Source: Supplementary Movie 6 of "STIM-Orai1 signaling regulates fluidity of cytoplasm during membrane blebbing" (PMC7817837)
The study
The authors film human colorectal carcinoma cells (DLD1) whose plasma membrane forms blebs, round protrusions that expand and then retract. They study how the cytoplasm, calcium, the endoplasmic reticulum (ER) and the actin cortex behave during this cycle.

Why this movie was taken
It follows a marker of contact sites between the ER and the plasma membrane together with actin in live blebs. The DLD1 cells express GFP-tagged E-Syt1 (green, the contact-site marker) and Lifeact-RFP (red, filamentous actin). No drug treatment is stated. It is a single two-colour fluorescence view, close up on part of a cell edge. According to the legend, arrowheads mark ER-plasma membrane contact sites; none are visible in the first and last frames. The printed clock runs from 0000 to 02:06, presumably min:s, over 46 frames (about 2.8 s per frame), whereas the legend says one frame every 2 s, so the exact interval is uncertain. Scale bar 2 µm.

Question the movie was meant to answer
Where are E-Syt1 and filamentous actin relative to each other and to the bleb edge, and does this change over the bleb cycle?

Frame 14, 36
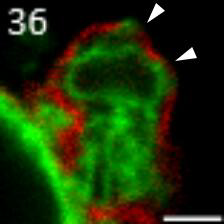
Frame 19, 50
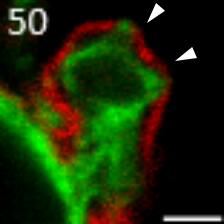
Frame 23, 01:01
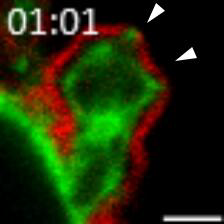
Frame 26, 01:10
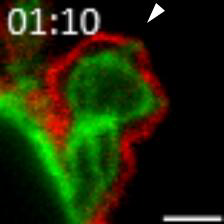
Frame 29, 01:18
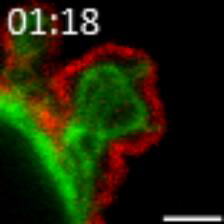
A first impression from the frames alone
The bleb outline becomes a polygon whose corners sit at the E-Syt1 contacts. Frames: the initially rounded tip flattens and dents between the apical and shoulder E-Syt1 sites from about 42-50. Both sites stay as outward corners, and ER is drawn into a point at each. The shoulder corner stays sharp after its bright ER has begun to pull back (01:07-01:15). Inference: the contacts, or the thin cortex around them, are local spots of low inward tension, so the rest of the cortex draws in between them. Pure ER pulling would be expected to dimple the membrane inward, so outward corners fit weak local cortex better than a loaded tether. This would give contacts a mechanical role in retraction shape.

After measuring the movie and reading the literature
Retracting bleb keeps corners at ER contacts
In one shrinking cell bulge, both marked places where the internal membrane network stays at the surface coincide with outward corners and sparse actin, but about half of the corners seen across four bulges have no such contact when they form, so a causal role is not shown.

The test that would settle this, changing contacts and scoring corners in many blebs, cannot be run here, and the available check of other corners came out mixed. Cause is therefore untested.

When a bleb stops growing, actin reassembles under its membrane and pulls it back. The first reader saw this bleb turn angular, with corners at the two arrowheaded E-Syt1 sites, and inferred that contacts are mechanically weak spots.

The spatial match is real for 2 of 2 sites. The contour richest in E-Syt1 turns about 1.6 to 4.6 times as sharply as the rest and carries less Lifeact. The dent survives two thresholds and, at frames 20-28, an outline from Lifeact alone, so green signal bulging past the actin does not explain it. The dent between the sites deepens from about 0.05 um near 40 s to 0.15 um at 67 s, and the shoulder corner lasts until about 75 s.

How it arises needs correcting. The apex was never simply round: an E-Syt1 bud projects there during expansion, and its angle softens from 53 to about 30-35 degrees. The shoulder moves about 0.7 um and at 30-50 s retracts as much as the facet beside it. Two further bends on the left have no such contact and ordinary Lifeact.

Across four blebs about 5 of 10 bends had ER or E-Syt1 close by. Movie 5's bleb is faceted after its ER leaves; its upper corner lies near the last close approach of ER, its lower-right one about 1 um away. In Movie 7, before the drug, two blebs have an E-Syt1 strand at a corner, but one has a sharper corner without it, and in the other a bend is detected before the strand reaches the tip. Whole-contour correlations in Movie 7 are mostly negative. Published stills are also mixed: a contact beside a corner with active Rnd3, on a smooth edge in Ezrin-null cells.

I favour patchy cortex reassembly, with contacts and corners both tending to lie where actin is late; this is inference. At 72-75 s sharpness still follows E-Syt1 when its relation to Lifeact is weak, but that relation had swung between -0.07 and -0.68 in the preceding frames, so it is a weak hint.

The paper reports and pictures the exclusion of E-Syt1 and actin; I found no description of corners. Irregular retracting membranes have been modelled (PMC4632591). What is new is a coincidence at two sites in one bleb.

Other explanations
1. Contacts causally set corners by keeping the cortex weak (the reader's idea): about 15%. For: 2 of 2 contacts in this bleb; Rnd3 S240A stills with a persistent contact near a corner at 20 and 50 s (n = 1). Against: about 5 of 10 bends without contacts; Movie 7 bottom bleb has a bend near x 140 at frame 5 with E-Syt1 percentile 6 while a strand reaches the tip only at frames 10-11; Ezrin KO contact at 0-25 s on a smooth edge (n = 1).
2. Corners are inherited bud geometry with ER trapped in them: about 15%. For: bud at frames 7-10, apical angle falling later. Against: the shoulder moves and the dent deepens later. Likely a contributor at the apex.
3. A taut ER strand pulling: about 5% or less as sole cause; an inward pull should dimple, whereas sites are outward. ER drawn into points because a contact holds while ER retreats is compatible with any of the above.
4. Artefact: below 5%. Corners persist for many frames, at two thresholds, and in Lifeact alone; a moving optical section through a 3D bleb cannot be excluded for part of the shape change.

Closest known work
Nearest: PMC7817837 (opened), same movie and the E-Syt1/actin exclusion; what is left is only that the 2 of 2 sites in this bleb coincide with outline corners. PMC4632591 (opened, passages): model in which the membrane wrinkles when cortex retracts faster than membrane shrinks; irregular retracting blebs, but no ER contacts fixing corners. PMC7387695 (opened, passages): review; tethers alter local membrane structure, plant contacts lie at tips of stretched Hechtian strands, cortical actin remodelling affects ER access; no bleb corners in the passages. PMC5532237 (abstract only): contour geometry predicts where Dictyostelium blebs start; initiation, not retraction. PMC10917420 (abstract only): VAPA contacts and motility; not bleb outline.

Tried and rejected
Local-curvature peak-picking gave spurious peaks where rays entered the dark ER lumen; outside-in rays and turning angle replaced it for the right side. Movie 5 frames 6 and 11 failed segmentation. Movie 7 whole-contour correlations: right bleb -0.15 to -0.79; bottom -0.32 to -0.86 in frames 3-6, then 0.30 to 0.62 in frames 7-11 (shift-null 0.13-0.35, not significant); top -0.14 to -0.68, then 0.27. They count against a general rule, though bulk ER at the bleb base dominates the signal and makes the test insensitive to thin strands. Top bleb contours included a filopodium and neighbour, so its corners were discarded. Second bleb of the main movie: rho -0.03 to 0.39 in nine frames, below shift-null 0.05 only at frame 43; a right-hand bend at frames 41-46 has E-Syt1 percentile 67-90 and Lifeact 3-16 (0 at frame 44), suggestive only. E-Syt1 labels the whole ER and light microscopy cannot prove a contact.

